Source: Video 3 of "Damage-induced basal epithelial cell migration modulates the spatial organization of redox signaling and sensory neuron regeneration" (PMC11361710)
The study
The authors injure the tailfin of anaesthetised larvae, 3 days post-fertilization, either by cutting it with a blade or by burning its edge with a fine cautery pen. They film skin cells, sensory axons and chemical signals in the living fin, and test touch sensitivity later.

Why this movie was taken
It follows one burned larva to look at the timing of axon damage. The Tg(Elavl3:GCaMP5) line carries a calcium sensor under a pan-neuronal promoter, active in both sensory and motor neurons. Signal is shown dark on a pale background; the authors use small black calcium-positive dots as their readout of damaged axons. Skin cells (keratinocytes) carry no label of their own here. Single panel, spinning-disc confocal, described in the methods as maximum projections. Frames were taken at 2 per min; the printed clock runs from 00:00 to 59:42, read as min:s. Scale bar 20 µm.

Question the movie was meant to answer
When and where do signs of axon damage appear in the fin during the first hour after a burn, and how does this relate in time to any movement of the tissue?

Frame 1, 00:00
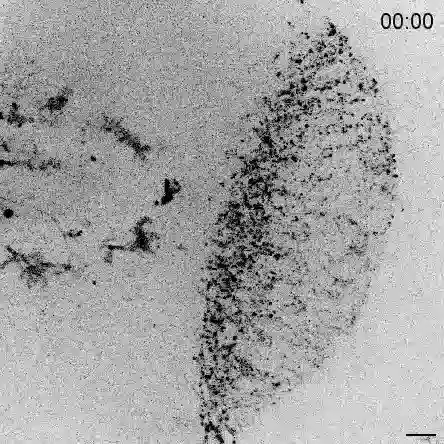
The larval tailfin is a thin fold of skin, two keratinocyte layers thick on each face, supplied by sensory neurons (Rohon-Beard and, increasingly, dorsal root ganglion cells). From other work, their cell bodies lie in or beside the spinal cord, and their fine endings branch among the keratinocytes to detect touch. A healthy axon keeps cytosolic calcium low, so GCaMP stays dim. When its membrane fails or it degenerates, calcium enters and the axon beads and breaks up, giving calcium-positive dots. The movie asks whether this damage appears all at once or spreads, and whether it accompanies tissue movement.

Damage is already widespread at clock zero, so its onset preceded filming. Dots fill the distal fin, some lined up in rows toward the margin, as fragmented axons would be. They are densest in an oblique band at the proximal border of this zone and sparser toward the edge, where heat probably destroyed some axons or the sensor itself. Proximal to the band, the fin is almost free of dots; intact axons there could simply be too low in calcium to see. The larger, branched signals nearer the trunk do not look like axon fragments and may be autofluorescent pigment cells. One frame cannot show whether the tissue is moving.

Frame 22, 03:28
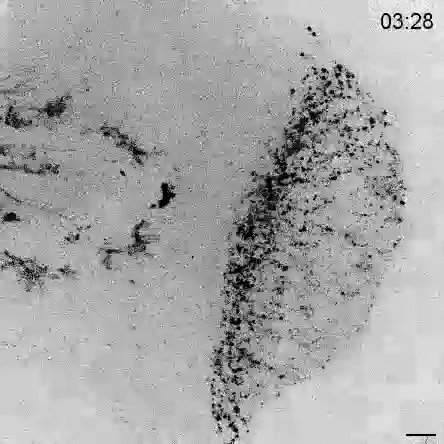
The damaged part of the fin is already on the move. The dot-rich zone shifts steadily away from the trunk, its proximal border advancing about 10-15 µm, while the presumed pigment cells beside the trunk move only 2-3 µm. This is therefore local tissue movement, not drift of the whole larva. Two isolated dots in the clear skin behind the band travel faster than the border, one of them about 26 µm at 7-8 µm/min, so the skin behind is closing on the burned zone. The outer margin advances less, and one end of the zone draws in toward the middle of the fin by more than 20 µm, so the burned tissue is being compacted as well as displaced. Some of the band's growing density is probably existing fragments crowding together rather than new damage.

Keratinocytes are unlabelled, but in other work on burned larvae they migrate abnormally (PMC11023313); an advancing sheet probably pushes the axon debris ahead of it, since skin merely dragged by shrinking tissue should lag. The fin behind the band stays nearly free of dots, so damage has not visibly spread toward the trunk. The dots move at this pace from the first frames, so the movement, like the damage, had probably begun before filming.

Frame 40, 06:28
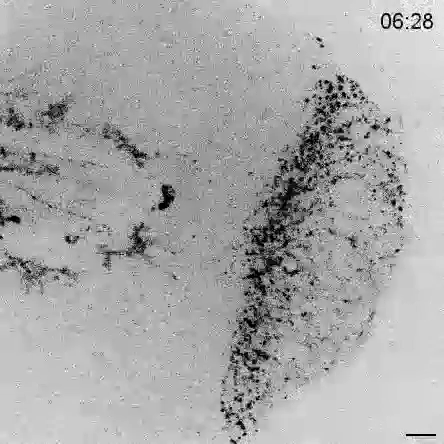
The burned skin keeps moving and compacting at much the same pace, with no sign of a second wave of axon damage. The proximal border of the debris band advances up to about 12 µm away from the trunk in 3 minutes, roughly 4 µm/min, while the pigment cells shift only 1-2 µm, mostly sideways. An isolated dot in the clear skin behind still moves at about 8 µm/min, twice the border's pace, as it would if the skin were piling up against the burned zone. The outer margin hardly advances, so the damaged zone narrows, and one end draws a further 8 µm or so toward the middle of the fin. Even the few isolated dots beyond that end shift with it in formation, as expected if the fragments ride passively in moving skin.

The skin behind the band remains almost clear, so the border probably marks displaced, already damaged axons rather than newly injured ones. Within the zone, fragments now outline a small ring and a larger rounded clearing. These may be swollen or rounded cells pushing debris aside, or fluid between the layers; unlabelled keratinocytes leave this open.

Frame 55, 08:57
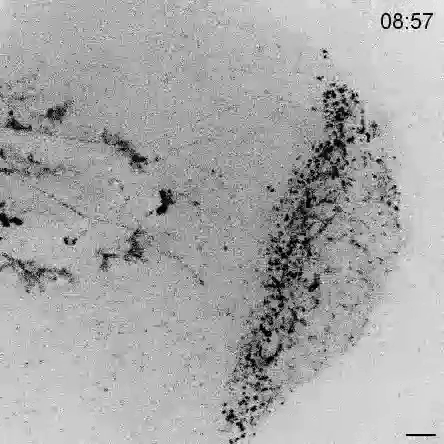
The skin carries the axon debris outward a little faster, about 5-7 µm/min at the middle of the proximal border, while the two ends of the band gain little. The outer margin still hardly moves, so the damaged zone narrows by roughly another 20 µm and debris keeps crowding together.

A few isolated dots in the otherwise clear fin behind the band show that the skin there is moving too. They travel about 15-20 µm away from the trunk, keeping pace with the border, past nearly stationary pigment cells. If the burned tissue were merely shrinking and dragging its neighbours, skin farther back should lag, so this favours a keratinocyte sheet advancing from behind, though the dots are few and their layer is unknown.

The small fragment ring collapses into a clump as it is carried along, and another appears farther along the band, so these outlines are transient. No wave of new dots follows the moving skin.

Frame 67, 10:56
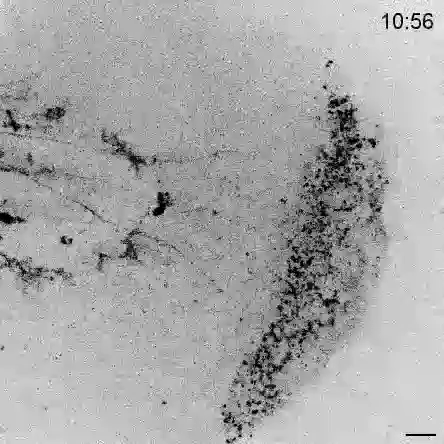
The burned skin is now being compressed from both sides. The proximal border still advances about 10-13 µm in 2 minutes, but the outer margin, until now nearly fixed, draws back toward the trunk by up to about 10 µm. The damaged zone therefore narrows by some 20-25 µm across its middle, and debris near the margin closes on the main band. One end of the band draws in another 8 µm while the opposite end barely moves.

The dots in the skin behind the band still travel 12-15 µm outward, keeping pace with the border, which again favours an advancing keratinocyte sheet. The retreating margin adds a second component, probably shrinkage or crumpling of heat-killed tissue, perhaps with contraction at the edge.

Faint thin lines between trunk and band, slightly clearer now, could be intact axons or pigment-cell processes; they show no obvious beading. With no new dots spreading behind the band, movement continues without visible further axon damage.

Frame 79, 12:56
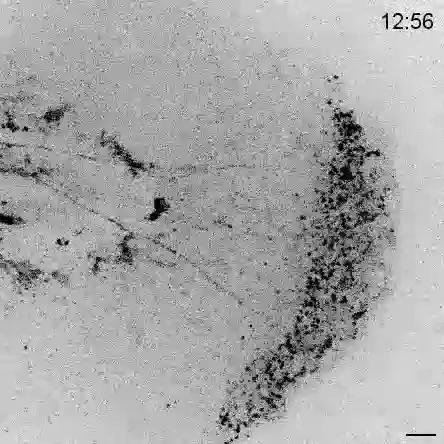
The skin continues to sweep outward, and the movement reaches far behind the burn. The proximal border of the debris band advances about 12-16 µm in 2 minutes, and scattered dots behind it move 10-17 µm. One dot more than 100 µm behind the border, beside the trunk, travels about 15 µm, while another near one end of the band barely moves. This supports regional keratinocyte sheet movement over local shrinkage, although that stationary dot may lie in another layer.

Debris now reaches the margin along part of the edge, and the larger clearing has filled in. Elsewhere the margin moves slightly outward, so its earlier retreat was not sustained everywhere.

A faint line about 150 µm long now runs from beside the trunk toward the band. Its length suits an axon better than a pigment-cell process, and its distal end moves about 10 µm outward, so moving skin may be pulling or stretching it. Its clearer signal could reflect rising calcium or just a straighter path; at this noise level, its grainy look does not establish beading.

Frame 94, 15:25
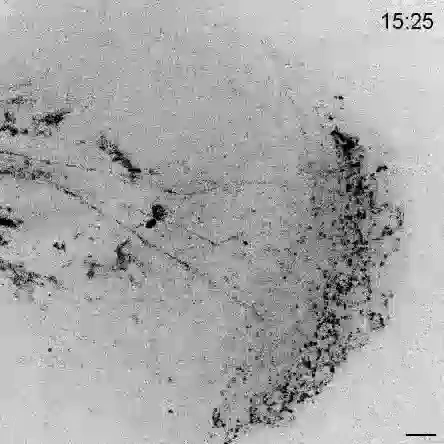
The skin is still sweeping outward without slowing, and it is now bending the axons it carries. Dots well behind the burn travel about 15 µm in 2.5 minutes, roughly 6 µm/min, and the debris border advances about as far in its middle. One end of the band draws another 13 µm or so toward the middle of the fin, while the opposite end hardly moves. Near the trunk, a faint, nearly straight line appears to have bowed sideways by about 15 µm into a shallow V. An axon fixed at its trunk side and embedded in skin that flows inward as well as outward would bend this way. The long line still shows no clear breakup.

The burned tissue is no longer only compacting. Marginal debris moves up to 10 µm outward and separates from the main band, leaving rounded clearings rimmed by fragments. Swollen cells or trapped fluid could explain these, though unlabelled keratinocytes leave that open. The band's proximal border looks looser, probably from unevenly moving debris, as no wave of new dots follows.

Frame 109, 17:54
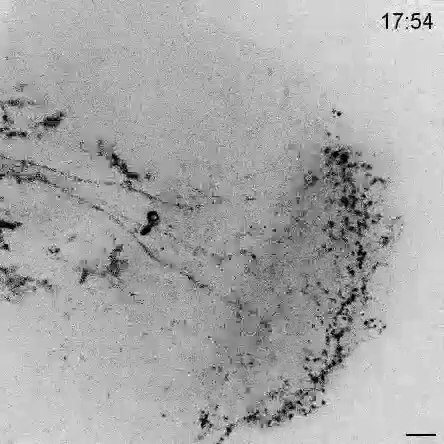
The outward sweep of the skin stalls in this interval. The debris near the margin reaches its farthest point at about 16-17 min, and by 17:54 parts of the band have begun to slip back. The dot at the end of the bent axon travels only about 6 µm outward in 2.5 minutes, less than half its earlier pace, but also moves about 10 µm sideways, as the marginal debris does too. Pigment cells near the trunk shift 3-5 µm in the same sideways direction and 2-5 µm back toward the trunk. They have drifted this way for some minutes, by about 10-14 µm sideways before this interval, so deeper fin tissue or the whole fin is bending as well. The skin and axons nevertheless move sideways faster than they do.

The debris band stops advancing as a unit. The dense clump at one end loosens into separate dots, while toward the other end debris thins to a narrow row near the margin. Probably the sheet is now running up against the edge and shearing fragments apart.

Behind the band, faint diffuse signal and scattered small dots are somewhat clearer. They could be new axon damage or fragments left behind; image noise prevents a firm choice. The axons nearer the trunk remain traceable and curved, without clear breakup.

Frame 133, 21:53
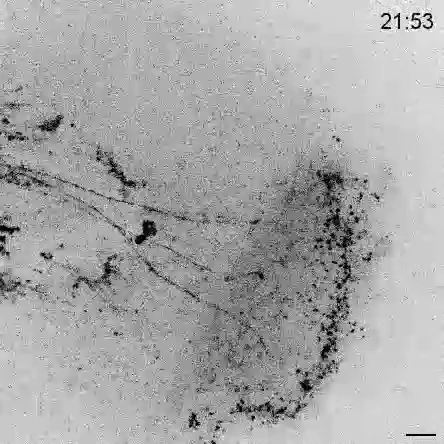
The outward sweep of the skin is over and has turned into a slow slip back. The debris band moves toward the trunk by roughly 5-10 µm, but pigment cells shift 2-5 µm the same way, so much of this is probably shared movement of the fin. One end of the band still draws about 15 µm toward the middle of the fin, against about 5-7 µm sideways for the nearest pigment cells. Some local compaction therefore continues. Countable debris dots have also thinned by about a third since 11 min. Crowding explains part of this, and clearance or loss of debris may contribute.

Behind the band, at least three axons are now traceable well over 100 µm from the trunk; one ends in a dark spot that scarcely moves after about 20:23. Some dots I called possible fragments last time now line up along these axons. Their greater visibility could reflect modestly raised calcium or flatter, better-focused tissue. Their distal parts look grainy, without convincing fragmentation.

Diffuse signal forms a zone beside the debris, possibly thickened, bunched skin that is autofluorescent. No clear second wave of axon damage follows the movement.

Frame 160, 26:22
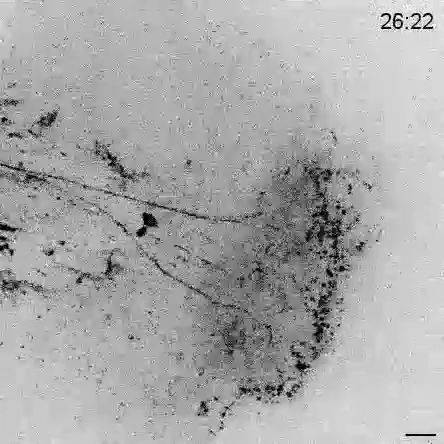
The skin has passed from sweeping outward to a slow backward and inward settling, and the axons within it are flexing rather than breaking up. Over 4.5 minutes the debris band and marginal fragments slip about 5-8 µm toward the trunk, while the pigment cells move only 1-2 µm that way, so this slip is now more than shared fin movement. The debris along one side of the fin moves about 13 µm toward the middle, against 3-7 µm for pigment cells. Elastic recoil or shrinkage of the burned edge could drive this; unlabelled keratinocytes leave the choice open.

The visible ends of two axons hardly retreat, so the skin between them and the debris is compressed, which fits thickened tissue there. Another axon's distal part curls into a hook, probably because its surroundings shift unevenly. The longest axon is now more continuous than its earlier grainy look suggested, arguing against fragmentation. Patchy signal near the hook darkens slightly, but no clear wave of new dots appears.

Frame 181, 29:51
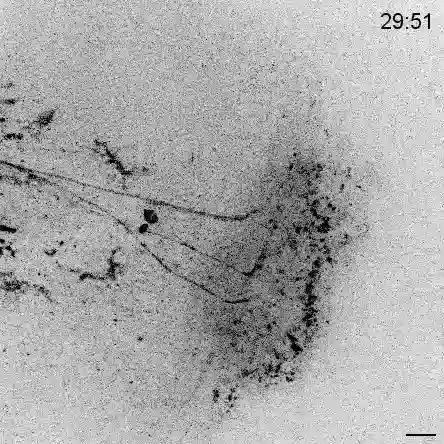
The burned margin is contracting inward somewhat faster than before, and the axons behind it are folding rather than fragmenting. Debris at the middle of the margin moves about 5-11 µm toward the trunk and clumps farther along one side move about 11-13 µm toward the middle, while pigment cells shift only about 2-3 µm. The outlying clump at that side's end instead moves about 6-8 µm outward as well as inward, so debris converges on the wound's centre. Shrinking dead tissue or active keratinocyte contraction could do this; uniform elastic recoil fits less well.

Three axons now bend the same way near their visible ends. The middle one joins a dark segment, present earlier as an apparently separate piece, through a sharp kink, and the lowest one's tip swings about 8 µm toward the middle. This suggests that shortening skin buckles axons anchored nearer the trunk. Darker bends may reflect raised calcium or folded length. No wave of new dots appears, though changed image noise makes tiny dots unreliable.

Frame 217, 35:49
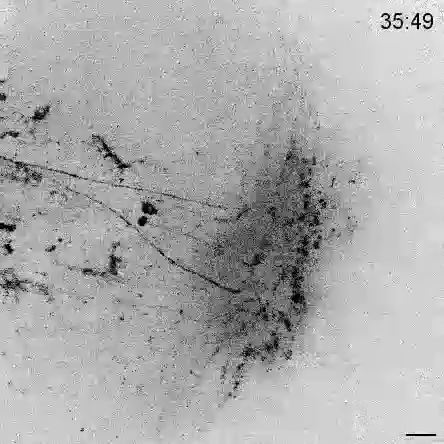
The burned margin keeps contracting inward but has slowed, and the visible debris is thinning fast. Marginal debris moves about 5-8 µm toward the trunk in 6 minutes, against 1-3 µm for most pigment cells. Along one side, clumps draw 14-16 µm toward the middle, but pigment cells shift about 3-6 µm the same way, so part of this is shared fin movement. Countable dots fall by roughly a third or more over the interval. Fragments merge into clumps as the tissue contracts, but clearance or shedding of debris may also contribute. General bleaching is unlikely to explain it, because the lower axon's shaft keeps its signal.

The axon ends inside the wound are becoming hard to follow. The middle axon's kink shrinks to a dark clump as the stretch leading to it fades, the upper axon's bent end is at times separated from its shaft by a gap, and the lower axon's hooked tip fades and returns before it dims. Falling calcium or breakage could do this. The diffuse signal around these ends deepens over the same minutes, however, so loss of contrast in thickened, blurred tissue is at least as likely and no break is established. The lower axon's shaft is continuous back to the trunk, and no wave of dots spreads along the shafts.

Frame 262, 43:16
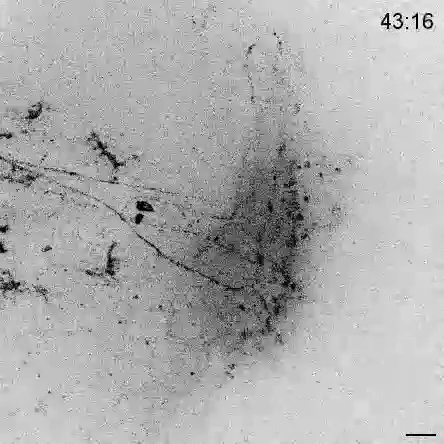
A second episode of likely axon damage now appears outside the burned zone. Between about 39:18 and 40:47, two thin neurites on one side of the fin, some 60 µm beyond the debris, become visible one after the other, each within about a minute. They stay, and the one nearer the trunk starts as a nearly continuous line and looks more dotted by 43:16. Calcium entry followed by beading would explain this, though skin curling into the imaged depth could also reveal them. They appear more than 20 minutes after the outward sweep ended, so that sweep is unlikely to be their immediate trigger.

The margin continues to contract: debris there moves about 10 µm toward the trunk and the clumps along the opposite side draw up to about 14 µm toward the middle, against 1-5 µm for pigment cells. The diffuse zone darkens, consistent with further thickening, and few countable debris dots remain. The upper axon's bent end repeatedly rejoins its shaft, and the lower axon remains continuous, so the axons entering the wound show no clear break.

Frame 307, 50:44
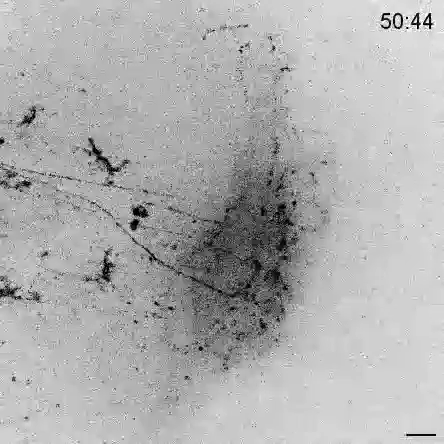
A further sign of likely axon damage appears outside the burned zone, again abruptly. Between 46:45 and 48:15 a third thin neurite, about 30 µm long, becomes visible near the two that appeared around 40 minutes, and it persists. Over the same interval several short segments and dots appear on the opposite side of the fin, behind the debris. Calcium entry into separate endings would explain this, although tissue rising into the imaged depth remains possible. The earlier pair looks more broken up by 50:44, which fits beading, but noise makes this provisional.

Margin contraction is now slow: debris there moves about 6-8 µm toward the trunk in 7.5 minutes, and pigment cells shift 3 µm the same way. The lower axon stays continuous and can now be followed through its hook, which turns back among the debris clumps. The middle axon's dark clump intermittently regains its connecting stretch. Both axons therefore still reach into the thickened tissue, which hides parts of them at times.

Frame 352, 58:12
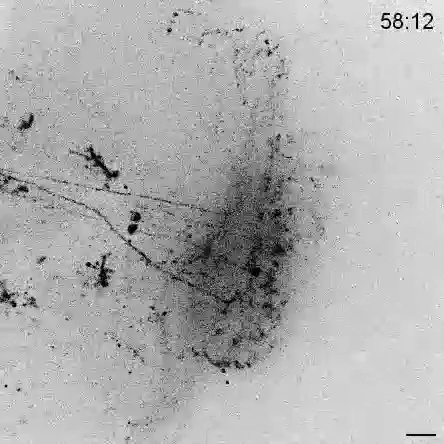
Likely axon damage keeps appearing at both flanks of the burn, even though the wound margin has nearly stopped contracting. Between 54:13 and 55:43 another hooked neurite appears beyond the earlier three, about 100 µm from the dense debris, and a thin 30 µm segment emerges behind the debris on the opposite side, nearly continuous at first and a row of dots about two minutes later. By about 57 min a dotted arc some 50 µm long also appears farther out on that side, near the fin margin. All persist. The earlier neurites become more clearly rows of dots by 58:12, which strengthens the case for calcium entry followed by beading. Near-simultaneous appearance on both sides could also mean a small change in imaged depth, but that would not easily explain the progressive beading.

A row of dots along the wound's border also sharpens, probably partly from debris crowding. Marginal clumps and pigment cells now shift together by about 3-5 µm, so little local contraction remains. Meanwhile the main axons entering the wound stay traceable without breakup. The later damage therefore seems to strike separate endings piecemeal, long after the outward sweep, perhaps through delayed degeneration.

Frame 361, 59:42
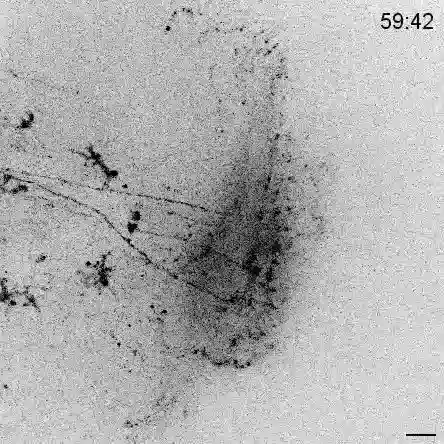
The wound has almost come to rest: over these 90 seconds the debris clumps, the border row of dots and the pigment cells all hold position to within about 1-2 µm, so local contraction is no longer detectable. The two main axons still run into the thickened tissue, and the lower one can be followed to its hook. Between them, thinner lines, including the middle axon beside the paired pigment cells, also still reach the wound border. The late-appearing neurites at the flanks persist as dotted rows, and the arc near the margin on the debris side is now clearer than before. The short row behind the debris is made of separate dots, which fits fragmentation.

Over the hour, most visible damage was present at the start and was carried by about 16-17 minutes of outward skin movement. Because both began before filming, their order remains unresolved. Later signs of damage were sparse and patchy, appearing well after that movement ended.

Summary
Sensory neurons send fine endings among the fin's keratinocytes. A damaged axon lets calcium in and breaks into GCaMP-positive dots. At 00:00 the burn has already left dots throughout the distal fin. Until about 16-17 min, skin carries this debris away from the trunk, at 3-8 µm/min. Across the middle, its proximal border travels some 70-80 µm, and the damaged zone is compacted against the margin. Isolated dots far behind the border move at 7-9 µm/min from the first frames, at first faster than the border, so an unlabelled keratinocyte sheet is probably advancing from behind. The companion movies agree: labelled keratinocytes sweep to the edge after a burn but hardly move after a cut. Shrinkage of burned tissue may contribute.

From about 17 min the movement reverses: the margin slips and then contracts toward the trunk and the wound's centre, until it is almost at rest by 59:42. The diffuse signal that deepens there probably marks thickened skin. A few axons stay traceable into this tissue, bent but largely unbroken. From about 39-40 min, neurites appear at the flanks and become dotted, probably from delayed calcium entry and beading.

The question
The movie answers this partly. Where and when damage is visible is fairly clear. At 00:00 dots fill the distal fin, while the skin behind is nearly clear. The 10:56 and 21:53 frames show that zone displaced and compacted, with no wave of new dots following the movement. Most visible damage therefore preceded or accompanied the earliest movement and did not build up during it. Sparse later signs, at about 40, 47 and 55-57 min and still present at 59:42, came well after the outward sweep. Which began first, damage or movement, is unresolved because both were under way when filming started. The companion movie in isotonic medium shows that the movement can be blocked, but it carries no axon damage sensor, so this one larva cannot show cause.

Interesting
1. Countable dots fall throughout the first 40 min, by about a third between 10:56 and 21:53 and to roughly a fifth of the first-frames number by 40 min, then level off. Crowding explains some of this; keratinocytes, which engulf nearly all axon debris in larval skin (PMC10110399), may also clear it, or dead tissue may be shed. The decline is fairly certain, the cause is not. Falling calcium would also dim dots; general bleaching is unlikely, because axon shafts keep their signal. Test: image a calcium-independent axon label with labelled keratinocytes and phagosomes.

2. Some axons bend as skin moves yet can be followed into the wound (35:49, 59:42). They may be anchored near the trunk and tolerate buckling. The bending is clear; survival is moderately sure. Test: use a membrane axon label, follow the same axons for a day, and block skin movement.

3. Flank neurites appear abruptly from about 39 min, during the inward contraction, and bead within minutes. Contraction strain, spreading wound signals or delayed degeneration could cause this, as could a depth change. In other zebrafish axons, severed pieces stay intact for up to hours before fragmenting (PMC3780720), so a delay of 40-55 min is plausible. Confidence is low to moderate. Test: acquire full-depth stacks with a second axon label, and inhibit contraction or axon degeneration separately.

